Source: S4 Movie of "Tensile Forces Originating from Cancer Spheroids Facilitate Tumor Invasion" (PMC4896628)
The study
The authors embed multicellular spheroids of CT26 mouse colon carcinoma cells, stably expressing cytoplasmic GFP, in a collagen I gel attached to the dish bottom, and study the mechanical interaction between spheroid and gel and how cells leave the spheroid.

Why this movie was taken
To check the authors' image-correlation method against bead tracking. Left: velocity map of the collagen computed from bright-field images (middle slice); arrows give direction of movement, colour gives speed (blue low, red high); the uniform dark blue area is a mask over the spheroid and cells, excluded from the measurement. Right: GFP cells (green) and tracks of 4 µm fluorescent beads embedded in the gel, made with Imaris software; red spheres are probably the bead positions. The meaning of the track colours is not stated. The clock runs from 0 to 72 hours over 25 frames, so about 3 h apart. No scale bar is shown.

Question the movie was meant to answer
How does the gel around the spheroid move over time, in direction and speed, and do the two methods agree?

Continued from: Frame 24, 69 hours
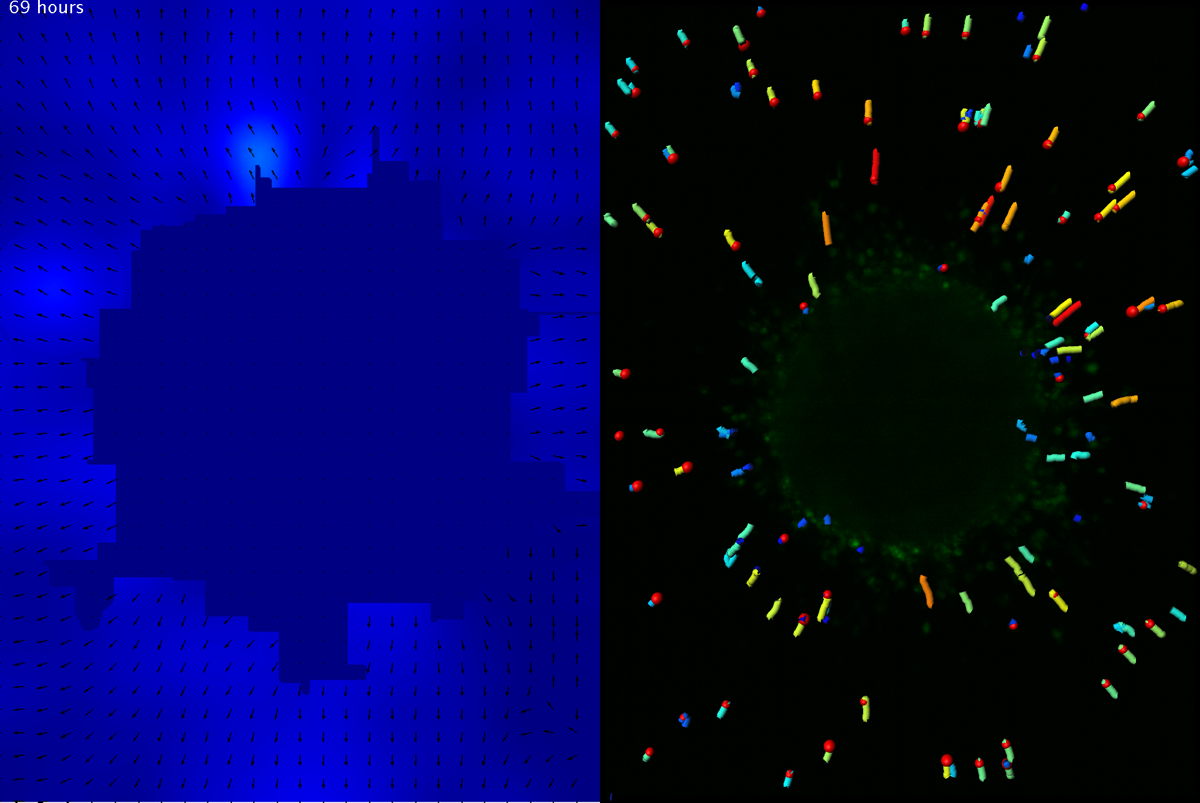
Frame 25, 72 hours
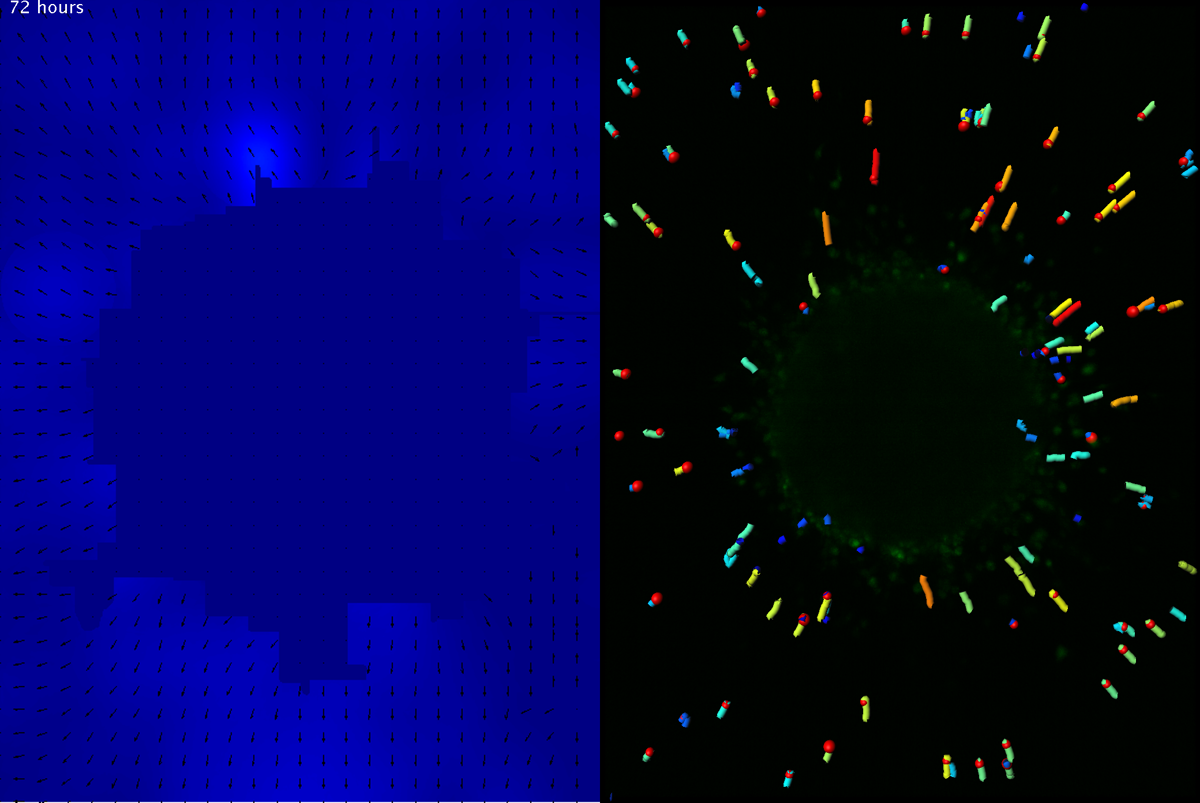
The collagen is still creeping outward around a dispersed tumour rim, although the map suggests that it is coming to rest. From 69 to 72 hours, arrows still diverge on nearly every side, but mapped speed falls across most of the gel. The bead spheres do not share this decline; they move outward as fast as before, so the weaker last map may partly come from having no later frame to compare. The lasting rim pocket also weakens, and the one farther round has almost merged with its surroundings. The rim pocket may still reflect local cell pushing or disturbed correlation.

This outward creep fits residual fibre recoil as the cells let go, but slow pushing would look similar. Most remaining bead spheres still sit near the inner ends of their tracks, and beads followed throughout have regained only about a tenth of their inward displacement. The collagen is therefore probably rearranged permanently, still held under tension, or both; the movie cannot separate these.

The GFP fringe stays scattered and dim. Over the whole movie, beads and map agree on inward flow, its stalling and the late reversal, but not on whether the reversal is ending.

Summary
The CT26 spheroid works as a contractile mass coupled to a fibrous gel. Its cells probably grip collagen through integrins and pull with actomyosin, while the dish bottom resists. Tissue surface tension can also draw collagen inward before cells leave, as reported for glioblastoma spheroids (PMC11069407). The gel already converges on the smooth, cohesive spheroid at 0 hours. Inflow then strengthens and spreads outward, staying near its maximum from about 24 to 30 hours. It falls from 33 hours and is weak by 45 hours. Around 51 hours the convergent pattern breaks up, and by 60 hours a slow outward flow appears on most sides. The map shows it fading by 72 hours, but the beads keep moving outward.

The GFP mass widens by roughly half, mostly before 45 hours, so it spreads while drawing collagen in. Bright-field frames of the same spheroid show cells leaving from 6–9 hours, before GFP reveals them at 12–15 hours, and dispersal continues after inflow stalls. The gel's slowdown could mean stiffened collagen or weaker, less coordinated pulling. The late reversal best fits partial recoil as traction falls, helped perhaps by fringe cells rounding up, but pushing by the spreading mass remains possible.

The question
The movie answers most of this. Collagen moves inward (0–45 hours), accelerates to a 24–30 hour peak, nearly stops, then slowly reverses (from about 54 hours). Near its peak, speed is usually highest near the spheroid but uneven between flanks.

Beads and map agree on inward direction, on the time of the peak and stall, and on the reversal: about nine in ten displayed beads move outward from 60 to 72 hours. Regional speeds agree well up to about 12 hours but poorly near the peak, when the map's dominant flank is not the fastest by beads. Depth differences between beads and the imaged slice, or moving cells in the correlation windows, could contribute. The methods also differ at the end, where mapped speed drops and bead speed does not. The bead panel is mirrored relative to the map, so the two cannot be compared side for side by eye. Track colours are unexplained and there is no scale, so absolute speeds are not given. Some outward and slow pockets in the map lie at single escaped cells and probably do not report the gel itself.

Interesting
1. Collagen inflow precedes the first escapes by only a few hours, and most of its rise comes while cells are already leaving. Early pulling may prepare fibre paths for escaping cells, escaping cells may add to the pull, or both may share a timetable. The order is clear; causation is unknown. Block myosin II before 6 hours or after 15 hours while imaging fibres by reflectance, and count escaping cells.

2. About nine-tenths of the inward bead displacement remains at 72 hours despite slow outward flow. Collagen may be permanently rearranged, as found between pulling breast cancer cells (PMC5635002), still under tension, or both. I am confident of limited recovery, but not of its cause. Relax the cells with cytochalasin D at several times and measure bead recoil; laser cuts would test remaining tension.

3. GFP dims in the core from the first hours, and in the rim mainly after 24–27 hours; from 45 hours both lose a similar fraction. Core cells may be hypoxic or dying, but light loss in thick tissue and bleaching could suffice. Confidence in a biological cause is low. Use death and hypoxia dyes, cleared or sectioned spheroids, and controls imaged only at the end.

